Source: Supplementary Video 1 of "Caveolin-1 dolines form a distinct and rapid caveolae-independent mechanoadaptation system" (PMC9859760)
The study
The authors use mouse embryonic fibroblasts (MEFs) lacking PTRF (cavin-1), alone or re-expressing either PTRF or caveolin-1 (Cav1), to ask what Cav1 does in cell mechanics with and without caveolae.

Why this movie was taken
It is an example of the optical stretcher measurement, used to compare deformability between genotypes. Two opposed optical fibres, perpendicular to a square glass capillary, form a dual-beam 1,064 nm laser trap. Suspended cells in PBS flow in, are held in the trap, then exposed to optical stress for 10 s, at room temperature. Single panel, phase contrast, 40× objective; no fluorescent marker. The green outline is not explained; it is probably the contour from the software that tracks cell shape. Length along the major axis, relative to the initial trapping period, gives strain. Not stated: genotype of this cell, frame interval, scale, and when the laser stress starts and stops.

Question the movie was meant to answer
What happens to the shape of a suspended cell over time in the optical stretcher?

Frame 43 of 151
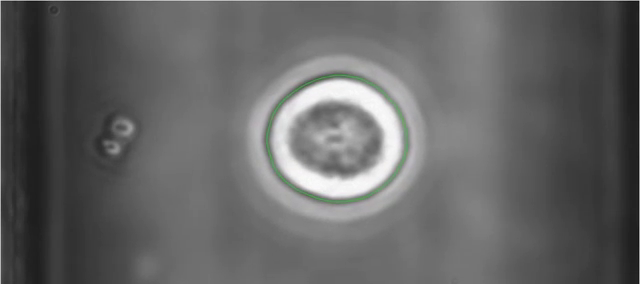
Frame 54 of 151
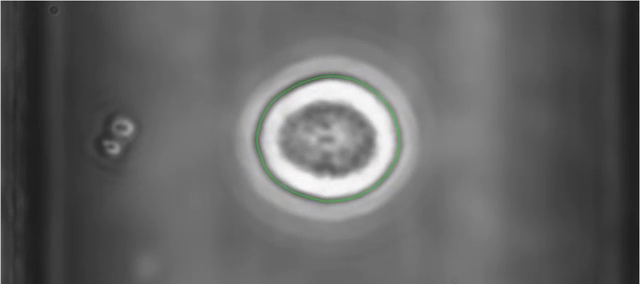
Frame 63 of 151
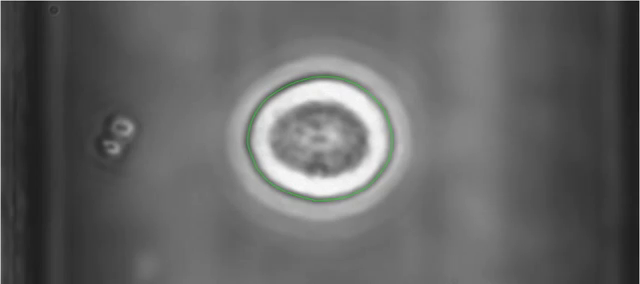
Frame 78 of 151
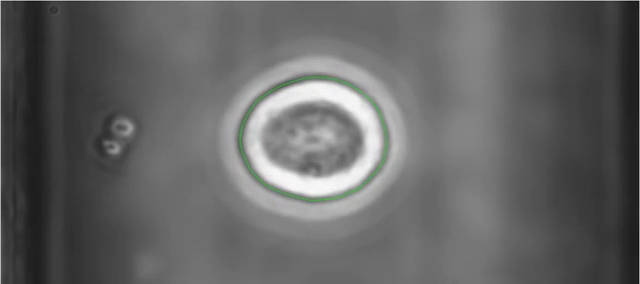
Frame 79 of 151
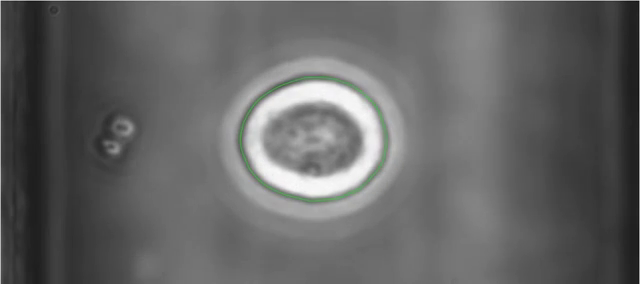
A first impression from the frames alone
Slowing creep followed by no measurable recoil: a combination simple linear viscoelasticity does not give. Seen: the cell reaches about 11% strain by frame 78 with a falling rate (about 5.5% at frame 43, 8% at 54, 9% at 63, 11% at 78). It then holds its length within about 0.5% for 72 frames after the medium along the beam axis dims. Inference: taking onset near frame 26, these values roughly follow a power law with exponent about 0.6. If the stress were constant and then fully removed, superposition with that exponent would return about half the strain by the end, fastest at first. A purely viscous cell would not recoil, but under constant load it should not slow either. So the cell may harden or yield plastically as it stretches, set its shape on cooling, or still carry a substantial load. Established: stretched cells usually recover partly (PMC6189960), and heat makes suspended cells more fluid-like (PMC3982451).

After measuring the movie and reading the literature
Laser-stretched cell stays stretched after laser dims
In the one cell filmed (1 of 1), two laser beams lengthened a suspended cell by about 11%, ever more slowly, and it then kept that length with no measurable spring-back after the laser signal dropped, whereas the paper's own average curves show cells losing about half of their stretch within 5 seconds.

One cell and one release event were available, with no record of power or temperature. What follows is a measured shape history and an untested cause.

The shape history is real. The cell starts round, lengthens along the beam axis to about 11%, thins by about 6% and roughly keeps its volume. Lengthening slows 3.4-fold between frames 31-40 and 70-78. From frame 79 to 151 the contour length does not fall. An independent ring edge falls by about 1 point, so a small recoil is possible; synthetic 1% shrinkage of the contour is detected.

The first reader's load history needs correcting. A bright band lies along the beams on both sides of the cell. It rises almost linearly from frame 4-5 to about 30, holds, and drops by 90% in one frame at 79. Power was therefore probably ramped, not stepped at frame 26, and the cell began to lengthen only near 70% of plateau. The quoted power law and its prediction of half recovery rest on a step the pixels do not support.

The broader inference survives. A general linear model, driven by the band with nothing left after release, misses the record by 0.40-0.60%, against noise of 0.1%; a yield rule fits to 0.10-0.12%. Slowing on cooling also fits, but only if it is about 100-fold or more. Fourfold slowing, the size of the published heat effect on compliance (PMC3982451), fails.

Against this, linear models with 80-85% of the load still present fit almost as well. The band returning to its starting level and a tenfold or greater rise in the cell's jitter variance, with stuck debris unchanged, argue against so large a load, but neither signal is calibrated. Rotation is unlikely because internal texture stays registered.

The source paper plots the opposite on average: a sharp rise at laser-on and loss of about half the strain within 5 s, in all genotypes and its example trace (Fig. 2b, Extended Data Fig. 2e). MOESM1 and the peer review file gave nothing on recovery; the reporting summary and source data had no readable text. The movie is thus an atypical cell or a different power protocol.

Incomplete relaxation with suspected plastic deformation in stretched mouse fibroblasts is already proposed (PMC6531482). What is left as new is one extreme case with late onset and no recoil together. A power log and more single-cell traces would settle it.

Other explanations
1. Substantial load persists after frame 79, about 15%. For: linear models with a large residual load fit well (Kelvin-Voigt with 80% residual holds within 0.10%; general model with load = band^4 and 85% residual, rms 0.14%). Against: the right-hand band returns to its frame 1-3 level; with residual load of 10% the general model stays at 0.37-0.46%; the cell's sideways jitter variance rises 10-fold or more (d2 variance/6: 0.0007-0.0009 at 26-78, 0.010-0.021 after) while debris jitter does not, as for a much weaker trap. That jitter is Brownian is assumed, and compression could damp it. y-MSD plateaus, so a weak trap probably remains.
2. Rotation of an already elongated cell into the beam axis, about 8%. For: explains onset, saturation and no recoil; texture does change over frames 1-25 (r=0.57), so some turning occurs during capture. Against: zero texture shift afterwards, near-constant spheroid volume, outline initially round to 0.5%. No three-dimensional view exists to settle it.
3. Ordinary linear creep with a nearly viscous cell, about 12%. For: general linear fits can hold the end value (11.3% at frame 151), and ramped power-law creep (exponent 0.95) recoils only 12.3 -> 11.5%. Against: such fits miss onset and slowing (1.3% at frame 22 against 0.05%; 11.9-13.5% at 78 against 11.3%).
4. Contour, compression or thermal-lens artefact, about 5%: the ring and core edges also show the stretch and hold, and synthetic shrinkage is detected.
5. Heat-damaged, dead or unusually fluid cell as a separate cause, about 5%; untestable here, and could underlie the best explanation.

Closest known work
Nearest: PMC6531482 (opened): suspended mouse fibroblasts in an optical stretcher, 1 s trap, 2 s stretch at 800 or 1200 mW, 2 s relaxation; relaxation incomplete after 2 s, and the authors hypothesise plastic deformation in Rac1-null cells. Same: cell class, method, strain size, plasticity idea. Differs: stepped power, population medians, incomplete rather than absent recovery in the passages read. Left as new: one cell with an apparently ramped load, late onset and no measurable recoil together. PMC3982451 (opened): HL60 cells soften and become more fluid with heat; no freezing of shape in the passages read. PMC6189960 (opened): stepped power, partial recovery; cites paclitaxel reducing relaxation. PMC6997127 (opened): same 1-2-2 s protocol. PMC6736998 and PMC5470826 (opened): background, no matching case in the passages read. Source PMC9859760: mean and example recover about half.

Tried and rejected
Step-onset power law (exponent 0.60, onset 26.6): rms 0.20% on frames 26-78, worse than Kelvin-Voigt 0.12% or Burgers 0.11%; the step premise fails because the band rises from frame 4-5. Simple ramp-driven linear models (load = band or band squared): rms 0.33-0.66% on creep. Kelvin-Voigt driven above 60% of band but free to recoil: fits creep (0.11%) but wrongly predicts recoil to 1.3%. General linear spectrum with zero final load: 0.40-0.60%. Fourfold thermal slowing: 0.42-0.43%. Strain steps do not correlate with axial drift steps (r=-0.11); the cell drifts 32 px left while stretching, then stops, unexplained. Frame time was not inferred from Brownian motion because scale is unknown and compression distorts small motion.

